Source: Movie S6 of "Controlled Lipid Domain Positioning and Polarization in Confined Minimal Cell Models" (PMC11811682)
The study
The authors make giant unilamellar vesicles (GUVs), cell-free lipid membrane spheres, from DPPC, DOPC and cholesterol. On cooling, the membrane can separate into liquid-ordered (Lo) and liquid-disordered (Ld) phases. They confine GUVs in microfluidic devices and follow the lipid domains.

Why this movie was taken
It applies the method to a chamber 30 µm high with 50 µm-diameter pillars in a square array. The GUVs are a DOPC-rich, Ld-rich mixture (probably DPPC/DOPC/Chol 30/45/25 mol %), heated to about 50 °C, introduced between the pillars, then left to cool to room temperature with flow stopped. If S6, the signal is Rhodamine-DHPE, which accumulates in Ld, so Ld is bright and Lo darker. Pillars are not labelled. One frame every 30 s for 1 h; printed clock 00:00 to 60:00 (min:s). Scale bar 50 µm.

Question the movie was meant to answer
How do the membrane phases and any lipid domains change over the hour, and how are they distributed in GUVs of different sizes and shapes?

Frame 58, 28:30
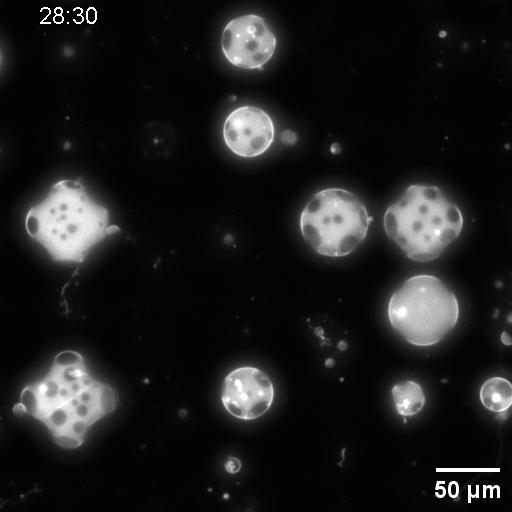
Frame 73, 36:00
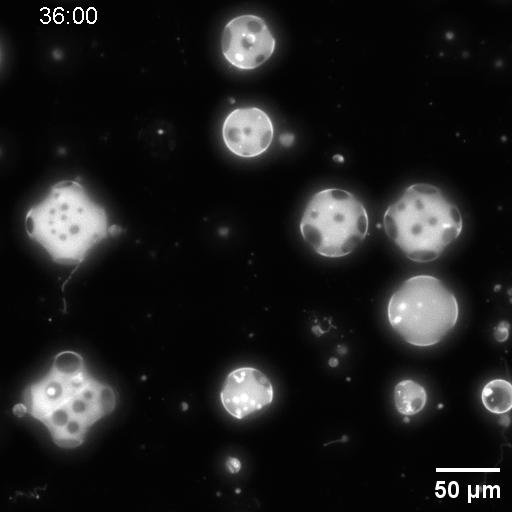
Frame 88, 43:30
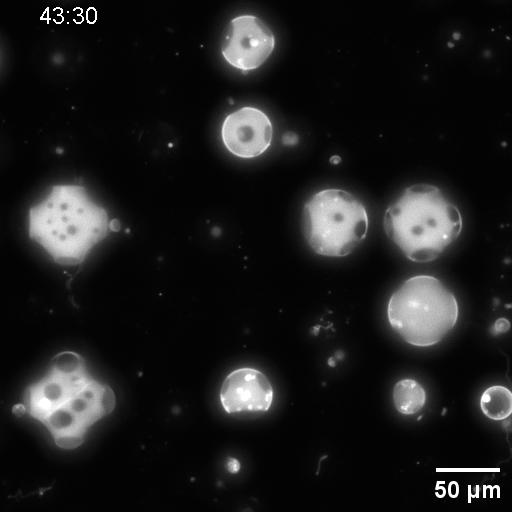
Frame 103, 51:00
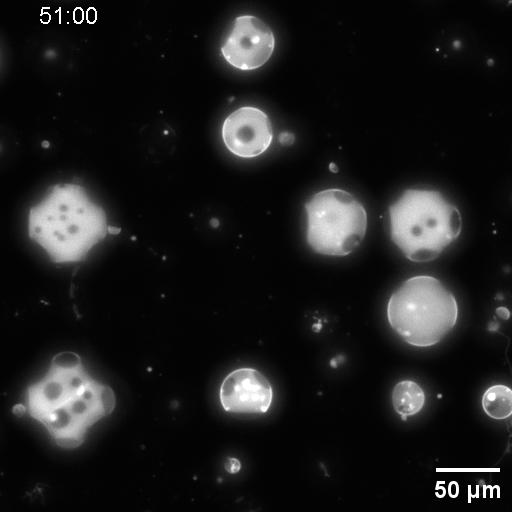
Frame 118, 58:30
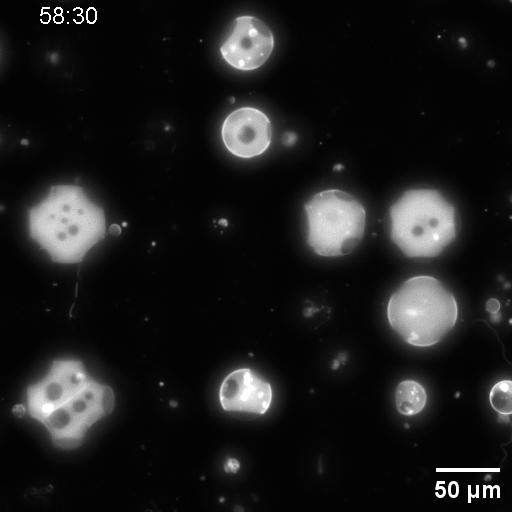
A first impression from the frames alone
Lo, the expectedly stiffer phase, takes over the curved lobes and leaves Ld on the flattened faces. Seen: lobe after lobe goes from a bright rim to a dim cap with a straight bright edge at its base, and the Ld-rich face ends up nearly octagonal. Established: Lo is usually stiffer than Ld, so bending alone favours Lo where curvature is low. Inference: a short boundary at the lobe neck saves more line energy than bending costs, and the minority phase takes the caps. Faster merging on free side walls than on faces near floor or ceiling is a competing kinetic explanation.

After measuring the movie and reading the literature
Scarcer membrane phase collects in the bulging lobes
As three lipid vesicles squeezed between pillars cooled and separated into two membrane phases, the scarcer, more ordered phase came to cap all twelve of their free lobes, which is the effect the source paper reports and attributes to saving boundary energy.

What cannot be tested comes first: these movies hold no measure of line tension, bending stiffness or 3D shape, and no reheating, so the energetic cause stays an inference.

When a mixed lipid membrane cools it splits into an ordered phase (Lo) and a disordered phase (Ld). Vesicles squeezed between pillars keep free lobes in the gaps. The first reader noticed that Lo, usually the stiffer phase, ends in those lobes.

That is correct. In three separating vesicles, 12 of 12 lobes start with a red rim of 0.91-1.22 of the face and end at 0.29-0.66. A lobed neighbour that never separates keeps 0.93-0.99 in all four lobes, and a weakly lobed one is incomplete. The two-colour companion shows membrane still in the lobes, now cyan.

Does stiffness or scarcity choose the phase? In straight channels, two Lo-rich vesicles end with Ld at 4 of 4 tips and one Ld-rich vesicle ends with Lo at 2 of 2. Figure 3 shows the swap over 131 and 28 vesicles. Scarcity wins, but not strictly. In the paper's Table S2, among halves of vesicles with Ld below 50%, 64 of 114 carry Ld poles while 27 carry Lo poles and 23 neither; at or above 50%, 31 of 50 carry Lo poles, 3 Ld and 16 neither (my tally). The exceptions lean towards Lo, perhaps because projected area misjudges the fraction.

The reader's mechanism, boundary saving beating bending, fits and rough textbook numbers favour it, but it is unproven. Kinetics clearly contribute: face patches remain after an hour, and their area shows no clear decline in the three vesicles, so I did not see them drain into the lobes.

Cap closing looks sudden by eye in 8 of 12 lobes, but my automatic step test did not separate these from the control. I therefore give that detail little weight.

The main finding is the paper's own headline. Its text gives the perimeter argument, says the localization is independent of phase type, states that curvature is too low for sorting, and invokes kinetic trapping. Figure 5 and Figure S5 show this pillar experiment. Scaffolded-vesicle work and a flow simulation, read in part, give the usual expectation that the softer or disordered phase takes high curvature, which is why the result first looks odd. Nothing of the main finding is new; interest is low.

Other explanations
1. Kinetic: free-lobe domains merge faster than face domains. For: face patches remain at frame 121 (4, 3, 2 in A, B, C) with no clear area loss, one cap per lobe, and the paper itself invokes kinetic trapping. Against: the paper describes directed transport along channel edges, which I did not measure. About 40% that it contributes substantially, 15% as sole cause.
2. Stiffer Lo resists curvature, so bending sets the pattern: about 3%. It predicts Ld in the lobes: 0/12 here. Lo-rich channel tips (4/4) would fit it, but the Ld-rich ones (2/2) do not.
3. Some intrinsic preference of Lo for free ends, added to the minority effect: about 7%. For: Table S2 exceptions lean to Lo (27/114 against 3/50). Against: 4/4 Lo-rich channel tips carry Ld, and projection bias is uncontrolled.
4. Artefact (bleaching, focus, lobe collapse): under 2%, from the blue channel and D.
5. Ld held by the walls: under 5%; in the two Lo-rich channel vesicles Lo lies along the walls.

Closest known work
Nearest: PMC11811682 (source, opened): same vesicles, same finding, same explanation. Nothing of the main finding is left as new; at most the timing of single cap-closing events.
PMC7474073 (opened, passages read): domains pinned by shape and bending rigidity on solid scaffolds, with line tension competing; it cites supported-membrane work with Lo in low-curvature regions, the opposite placement to this movie.
PMC13706962 (opened, passages read): 2D simulation in flow with fivefold bending contrast; softer phase takes high curvature. No neck-length saving in 2D (inference).
Other search hits seen as titles and openings only.

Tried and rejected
Bleaching, defocus or lobe retraction: rejected by the blue channel and D. Bending as selector: rejected by the phase swap.
Failed or unusable measures: automatic 'first below 0.75' times (lobes recover or rotate off axis); automatic step detection (did not isolate the visible events and overlaps the control); blue outline shape for touching vesicles; two small objects segmented with the channel vesicles in a check were ignored as unconfined. Dark-patch counting found 1-2 tiny false patches (11-24 px) on D, which sets its floor.

